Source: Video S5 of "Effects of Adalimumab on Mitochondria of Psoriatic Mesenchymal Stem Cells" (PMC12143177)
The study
The authors isolate mesenchymal stem cells from skin biopsies of psoriatic patients and healthy controls, treat some patient cells with the anti-TNF-alpha antibody adalimumab, and examine mitochondria with and without oxidative (hydrogen peroxide) or inflammatory (LPS) stress.

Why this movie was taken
It is the label-free view of patient cells, without adalimumab, given 200 µM hydrogen peroxide (caption: 1 h). Grey levels show refractive index from 3D holotomography (brighter means higher index), as a maximum-intensity projection of image slices. Cells were transfected with a red mitochondrial marker, shown in a separate movie, not here. Single panel, 60X, one frame every 2 min, printed clock 0 to 76 min. Scale bar 10 µm. The moment of adding peroxide is not marked.

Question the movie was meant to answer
Do the structure and appearance of these cells change during hydrogen peroxide exposure, and if so how and when?

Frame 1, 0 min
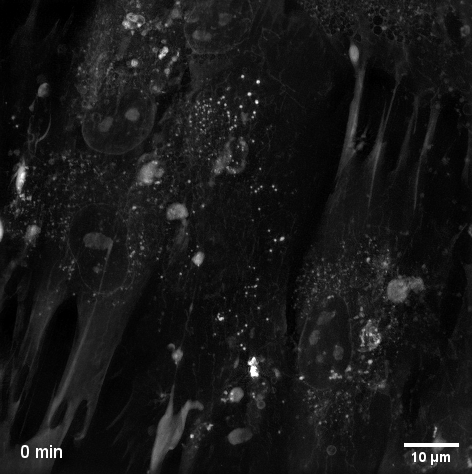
These are mesenchymal stem cells from skin, per the caption from a psoriatic patient and untreated with adalimumab: flat, adherent cells that hold their spread shape by pulling actin bundles against adhesions to the substrate. No label is used, so contrast follows how densely material is packed. Protein- and RNA-rich nucleoli stand out inside paler nuclei, and the small, very dense granules around them are probably lipid droplets mixed with lysosomes. Mitochondria give faint threads, clearest in the thin cytoplasm beside the uppermost nucleus. The mito-cherry companion movie shows this same field: the labelled cell is the central one, its mitochondria follow those threads, and the uppermost nucleus lies among them, so it is probably that cell's nucleus.

Hydrogen peroxide crosses membranes, partly through aquaporins, and oxidises protein thiols; with iron it yields hydroxyl radicals. Catalase and peroxidases normally remove it. The experiment asks whether 200 µM exceeds that capacity enough to alter cell structure.

At clock 0 the cells are still spread, with smooth, continuous nuclear envelopes, compact nucleoli and no chromatin condensation. Straight fibres run along tapering extensions, consistent with cytoskeletal tension. The layer is not pristine, though: gaps separate the narrow processes, rounded dense bodies lie among the cells, and a foamy patch of low-index vacuoles occupies one cell region. These could reflect earlier retraction, culture wear or debris; since the time of peroxide addition is unmarked, they cannot be assigned to it.

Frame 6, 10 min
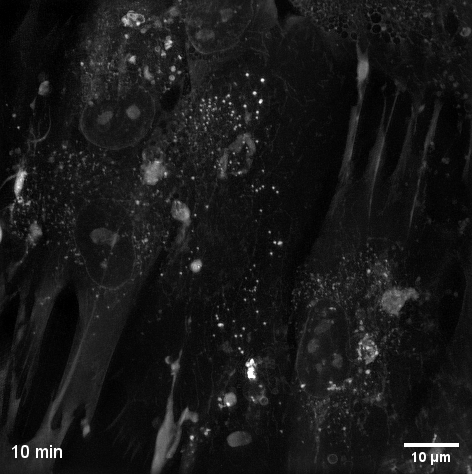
The right-hand cell is shifting as a whole while edges are remodelled around it. Its nucleus, granules and the dense swelling on its long process move together, by about 2 to 3 µm, away from the foamy region, while the two left-hand nuclei drift about 1 µm the opposite way. At the upper margin, a low-index gap already present beside the uppermost nucleus widens and darkens by 10 min. A slit next to the granule-rich cell at upper left opens into an oval dark space, either a gap between cells or a large vacuole. Near the lower left, a short trailing process shortens into a dense knob, and the dense process between the left and central cells withdraws its beaded tip. Together these suggest local loss of adhesion and actomyosin-driven traction. Peroxide can raise Rho-kinase and myosin contractility in neuronal cells, though over hours and during apoptosis (PMC5348499); ordinary migration could do the same here.

The broad left-hand extensions remain anchored. Nuclear envelopes stay smooth, nucleoli stay distinct, and granules shift without an obvious change in number. The foamy vacuoles persist. The cells show no general rounding, blebbing or chromatin condensation, and this view does not resolve mitochondrial condition.

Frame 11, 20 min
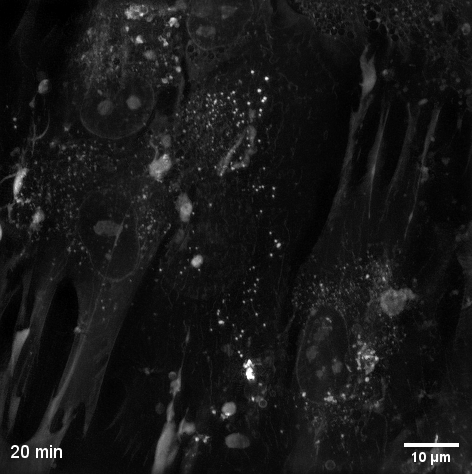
Neighbouring cell bodies are sliding past each other under tension without signs of dying. The two left-hand nuclei move about 1.5 to 2 µm toward the upper granule-rich region, and the granules around and between them move about as far, while the broad extension below stays in place. The right-hand nucleus and its granules move about 1.5 µm the other way, and central granules move less. Nuclei and cytoplasm therefore travel together, which looks like cell bodies being hauled by actomyosin against fixed extensions; a separate pull on the nuclei is not needed.

Below the foamy region, the dense swelling moves a further 2 µm and broadens into a forked wedge, and neighbouring thin processes lose their upper ends, consistent with tips detaching and retracting. At lower left the knob thins away by 14 min, as a dense wedge emerges in a neighbouring process from about 12 min. The looped structure in the central cell progressively narrows into a folded V; its identity is uncertain.

The gap beside the uppermost nucleus, still open at 14 min, largely closes by about 18 min, so an edge there re-spreads. Low-index vacuoles beneath that nucleus become clearer, possibly swollen endosomes or a change in focal depth. Nuclear envelopes and nucleoli remain intact. Peroxide could promote this remodelling, but ordinary motility remains sufficient to explain it.

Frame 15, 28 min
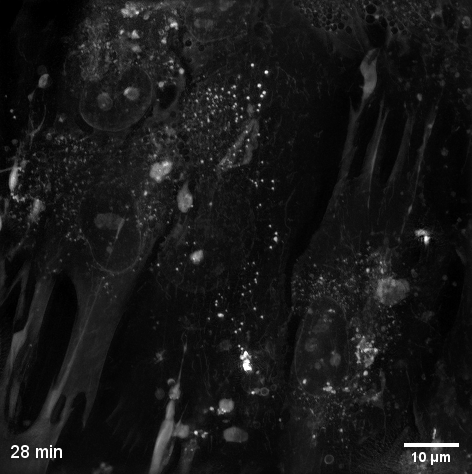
The cells largely pause their sliding, and local edge changes dominate while nuclei stay whole. The dense process below the foamy cell region is shorter but still forked at its tip, and a large low-index space grows above it from about 24 min. This could be tip retraction, merging vacuoles, or both. The space beside the granule-rich cell becomes rounded with a denser rim, which looks more like a large vacuole or a gap ringed by cell edge. The channel between the central and right-hand cells stays open without a clear widening.

The looped structure in the central cell reopens into a leaf-shaped outline, so it is a deformable structure, not a fold collapsing for good. Between 24 and 26 min every nucleus, granule and edge jumps by about 1.1 µm in the same direction within one interval, which is a shift of the field; apart from it, the left nuclei hardly move.

Some nucleoli look less uniform by 26 to 28 min, with dense spots or paler centres; by 28 min a small granule and a thin ring overlap the left nucleolus of the upper cell. Oxidative stress can reorganise nucleoli in other cells, but overlying bodies and focus could also explain this. The cells show no blebbing or chromatin condensation.

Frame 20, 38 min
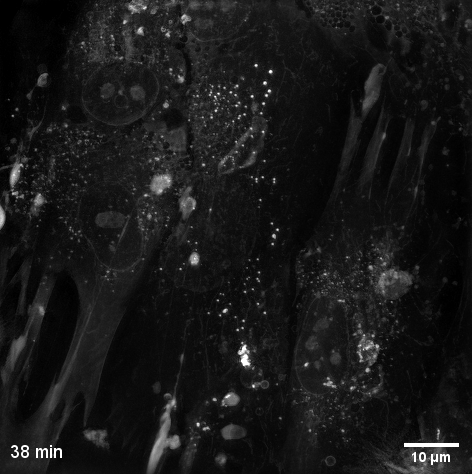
The granule-rich upper cell is reshaping its border with the central cell while its nucleus stays intact. The large rimmed space beside that nucleus does not vanish: between 28 and 34 min it shrinks and shifts about 3 µm down the border, then reopens modestly beneath the nucleus. By 38 min a smooth, moderately dense sheet fills the area below it, and the border becomes a continuous low-index cleft. A pocket that persists but changes size and place fits a gap or macropinosome-like vacuole squeezed by actin-driven edge folding; steady swelling damage should only grow. Peroxide's role remains unproven.

The thin ring that overlapped the left nucleolus slides about 2 µm relative to it and by 34 to 36 min lies between the two nucleoli, roughly 2 µm across. Sliding across a nucleolus favours a vesicle over or under the nucleus; this projection cannot prove it.

Below the foamy region, the dense process tip withdraws by about 2.5 µm, and the lower dense process between the left and central cells withdraws as far while its shaft looks twisted, supporting retraction at both. The nucleoli look more even, so their earlier spots were probably overlying bodies or focus. The cells still show no blebbing or chromatin condensation.

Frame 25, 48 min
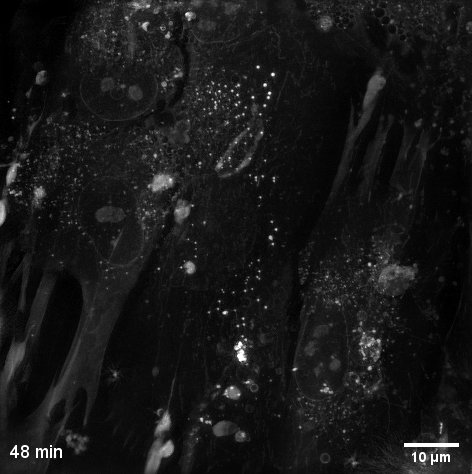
The cells continue local, traction-like retraction rather than a general collapse. Between the left and central cells, the dense process near the lower edge of the field withdraws its tip by about 2.5 µm. Its twisted shaft begins to untwist and gather into rounded masses only by 46 to 48 min. A beaded thread stays stretched ahead of it, like a retraction fibre still anchored to the substrate. The process below the foamy region withdraws about a further 2 µm as its tip rounds. The broad trailing extension of the left cell, steady at about 7.5 µm wide until now, begins to narrow, to about 6.5 µm. Actomyosin pulling against weakening adhesions could explain all three.

The granule-rich upper cell bends and widens its cleft with the central cell beside its nucleus. Further down, the cleft closes or is covered, and the smooth sheet becomes lobed, consistent with active edge folding.

The ring keeps its place between the nucleoli until about 46 min, then shifts by nearly 1 µm and fades at 48 min, as a vesicle lying against the nucleus might. Some rounded bodies appear in only one frame, so they are probably floating material, not blebs. Nuclei remain uncondensed, and peroxide's role remains unresolved.

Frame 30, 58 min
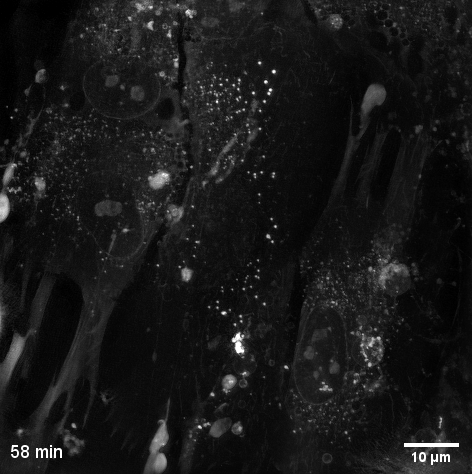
The upper granule-rich cell is rebuilding its edge against the central cell. The cleft that bent around its nucleus straightens and moves away from it, and extends further down between the cells by 58 min. Cytoplasm now fills the vacated space and surrounds a round, low-index space about 3 µm wide, clear by 54 min. This fits an advancing actin-driven edge folding over and trapping fluid, though a gap under the cell would look similar.

Elsewhere retraction continues. The left cell's broad trailing extension narrows from about 6.5 to 5.5 µm and splits into separate strands toward its end, and the straight fibre over that cell's nucleus shortens from roughly 7 to 4 or 5 µm, withdrawing from beside the nucleolus. If the fibre is an actin cable, both fit that cell losing tension or grip at its rear. The process below the foamy region pulls back about 2 µm and its tip swells into a bulb while its shaft thins, as expected when a detached tip's contents are drawn inward. The lower dense process withdraws 1.5 µm as two rounded lobes, and the thread ahead of it shortens by several micrometres, so part has probably lost its anchor or recoiled.

The central cell's loop narrows again into two strands. The ring between the upper nucleoli is no longer clear. The right-hand nucleus shows a sharper outline, probably from focus, and no nucleus condenses or fragments.

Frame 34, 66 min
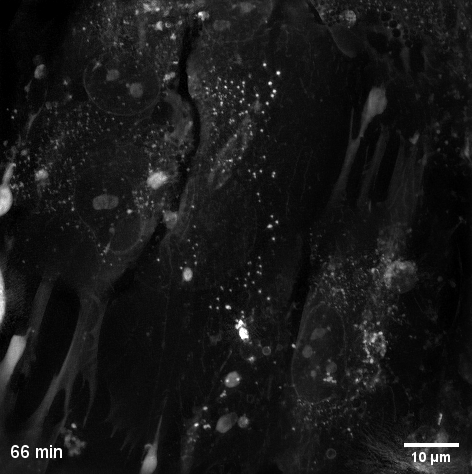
The upper granule-rich cell is pushing a smooth lobe toward the central cell while the cleft between them stays open. By 60 min the straight cleft bows outward around this lobe; by 66 min the facing edges have both moved about 2 µm toward the central cell, and the cleft is darker and continuous further down. This fits actin-driven protrusion on one side with edge withdrawal on the other. The low-index space behind the lobe loses some contrast but is still present at 66 min, so it is a lasting pocket rather than a brief one. Another smooth lobe grows at the margin near the foamy region.

The lower dense process retracts faster than before, its tip withdrawing about 4 µm and leaving a fine thread ahead. The bulb below the foamy region is drawn back another 1 to 2 µm, about as dense as before, as its shaft stretches. The left cell's trailing extension keeps thinning, most strongly near the cell body, and the fibre over its nucleus is reduced to a short stub at the nuclear rim.

The central loop's outline blurs and cannot be followed well. From about 58 min a dense rounded body appears at the left margin of the field and enlarges; it could be a rounding neighbour or floating material. Nuclei remain uncondensed, with distinct nucleoli. Simultaneous protrusion and retraction argue for active motility rather than collapse, but cannot isolate peroxide's effect.

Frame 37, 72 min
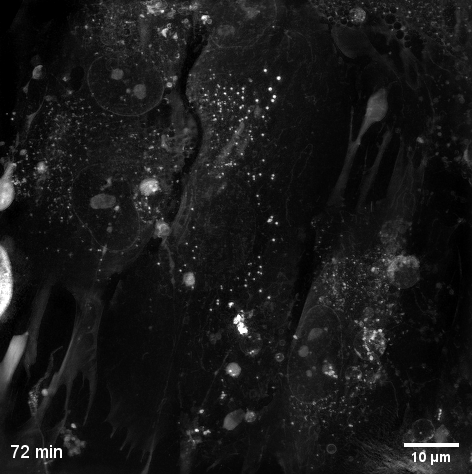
The left cell is losing its hold on its rear and on the side facing the central cell, while the lower dense process completes its withdrawal. The left cell's trailing extension thins further, from about 5 to 4 µm at mid-length, and its lower margin beside the nucleus, already uneven at 66 min, stays ragged. A dense body on that margin slides about 2.5 µm along it toward the trailing extension, and nearby dense granules move the same way by about 1 to 2 µm. A faint thread running from this body along the central cell, more than 10 µm long until 70 min, becomes thicker and beaded and shortens to about 9 or 10 µm by 72 min, as a retraction fibre would if its far end let go. The lower process tip leaves the field by 70 min, with only a thin thread behind. The channel between the central and right-hand cells also widens and lengthens, so both neighbours of the central cell are separating from it.

The lobe near the foamy region keeps spreading, whereas the lobe facing the cleft now holds its position. The bulb below the foamy region is drawn back about 1 µm more. A granule moves about 2 µm to overlap the left nucleolus between 68 and 70 min, probably above or below the nucleus.

Nuclear envelopes look sharper, probably from focus, and remain smooth without condensation. The rounded body at the left margin grows further into the field. The cells are losing contacts locally, not visibly dying; peroxide may contribute, but this movie alone cannot show that.

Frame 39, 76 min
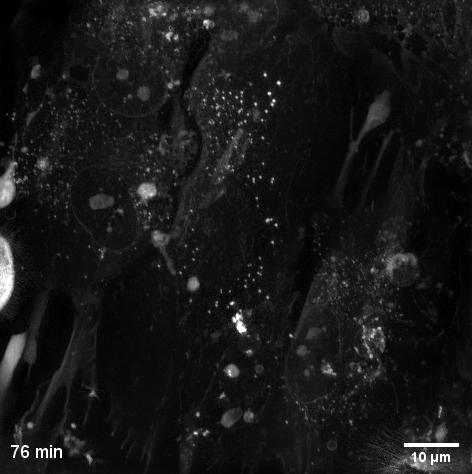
The left cell is probably releasing or reeling in the strand along its edge. The beaded fibre shortens from about 9 or 10 µm to 6 or 7 µm and thickens, while the dense body at its base keeps sliding, by nearly 2 µm, the same way as before, toward the fibre. Loss of an anchor with elastic recoil would explain this, although folding would look similar.

The upper cell's lobe keeps its front at the cleft but becomes laced with small, round low-index spaces, and the older pocket between lobe and nucleus grows darker and larger. Active folding could trap fluid this way, as in macropinocytosis; early vacuolation from stress is also possible. Its nucleus shifts about 1 µm toward the cleft. The process below the foamy region is still being drawn back, by about 0.7 µm, with its bulb slightly less dense, and the lobe there fades, so its spreading is no longer evident.

By the end, nuclei remain smooth and uncondensed, with distinct nucleoli. Over 76 min, cell edges and contacts changed progressively without visible death among the cells well inside the field. Without an untreated control or a marked addition time, peroxide's contribution stays unresolved, and this label-free view does not settle mitochondrial condition.

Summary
These flat mesenchymal stem cells balance actomyosin tension against adhesions, and over 76 min they remodelled their edges without visible death. From 0 to 20 min cell bodies slid past each other while the left-hand extensions stayed broad and anchored; the process below the foamy region was already withdrawing, and it continued to the end. From 20 to 48 min its tip rounded, as expected after a tip detaches. From about 40 min the left cell's trailing extension thinned, from about 7.5 µm to 5.5 µm at 58 min and 4 µm at 76 min, splitting into strands. From 48 to 66 min the upper granule-rich cell pushed a smooth lobe against the central cell, and a continuous cleft formed between them. By 70 min the lower dense process had left the field, and a thread at the left cell's edge then shortened and thickened. The two left-hand nuclei travelled about 5 to 6 µm toward the upper region, with the granules around them, while the right-hand nucleus moved about 3 µm the other way, after allowing for one 1.1 µm jump of the whole field. Nuclei stayed smooth and uncondensed, with distinct nucleoli.

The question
The movie answers this partly. Cell structure does change, gradually rather than suddenly: small processes retract from the start, the main extension holds until about 40 min, and the open cleft and thinned extensions are plain at 66 and 76 min. No cell well within the field blebs, rounds up fully or condenses its chromatin. A dense rounded body that enters at the left margin from about 58 min could be a rounding neighbour or floating material, so death nearby cannot be excluded. The mito-cherry companion shows the same field: the central cell keeps long mitochondrial threads to 76 min, with some shorter or beaded pieces late, so any fragmentation is modest in that one cell. In the matching movie of healthy-donor cells given peroxide, extensions also retract and re-form, so such remodelling is not peculiar to patient cells. With no untreated control or marked addition time, these changes cannot be assigned to peroxide.

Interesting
First, the upper granule-rich cell appears to rotate its nucleus. Its two nucleoli keep their spacing of about 5 µm, but the line joining them turns about 60 degrees clockwise between 0 and 76 min. Rotation is fairly likely, though a projection could hide tilt. Label-free tomography has shown whole-nucleus rotation in embryonic stem cells, and dynein is thought to help drive such turning (PMC6922317); inhibiting dynein or actin flow, with a DNA label, would test this.

Second, a straight dense fibre crosses the left nucleus until 48 min, then shortens from beside the nucleolus to about half by 58 min and to a stub at the nuclear rim by 66 to 76 min, as that cell's trailing extension thins. It may be an actin-cap cable losing tension, or a nuclear fold; I am unsure. Live actin and lamin labels would decide.

Third, the two left-hand nuclei stay about 24 µm apart while travelling together, with no clear border between them. They may share one binucleate cell, contrary to my earlier two-cell reading, or belong to coupled cells. Confidence is low; a membrane label would tell.

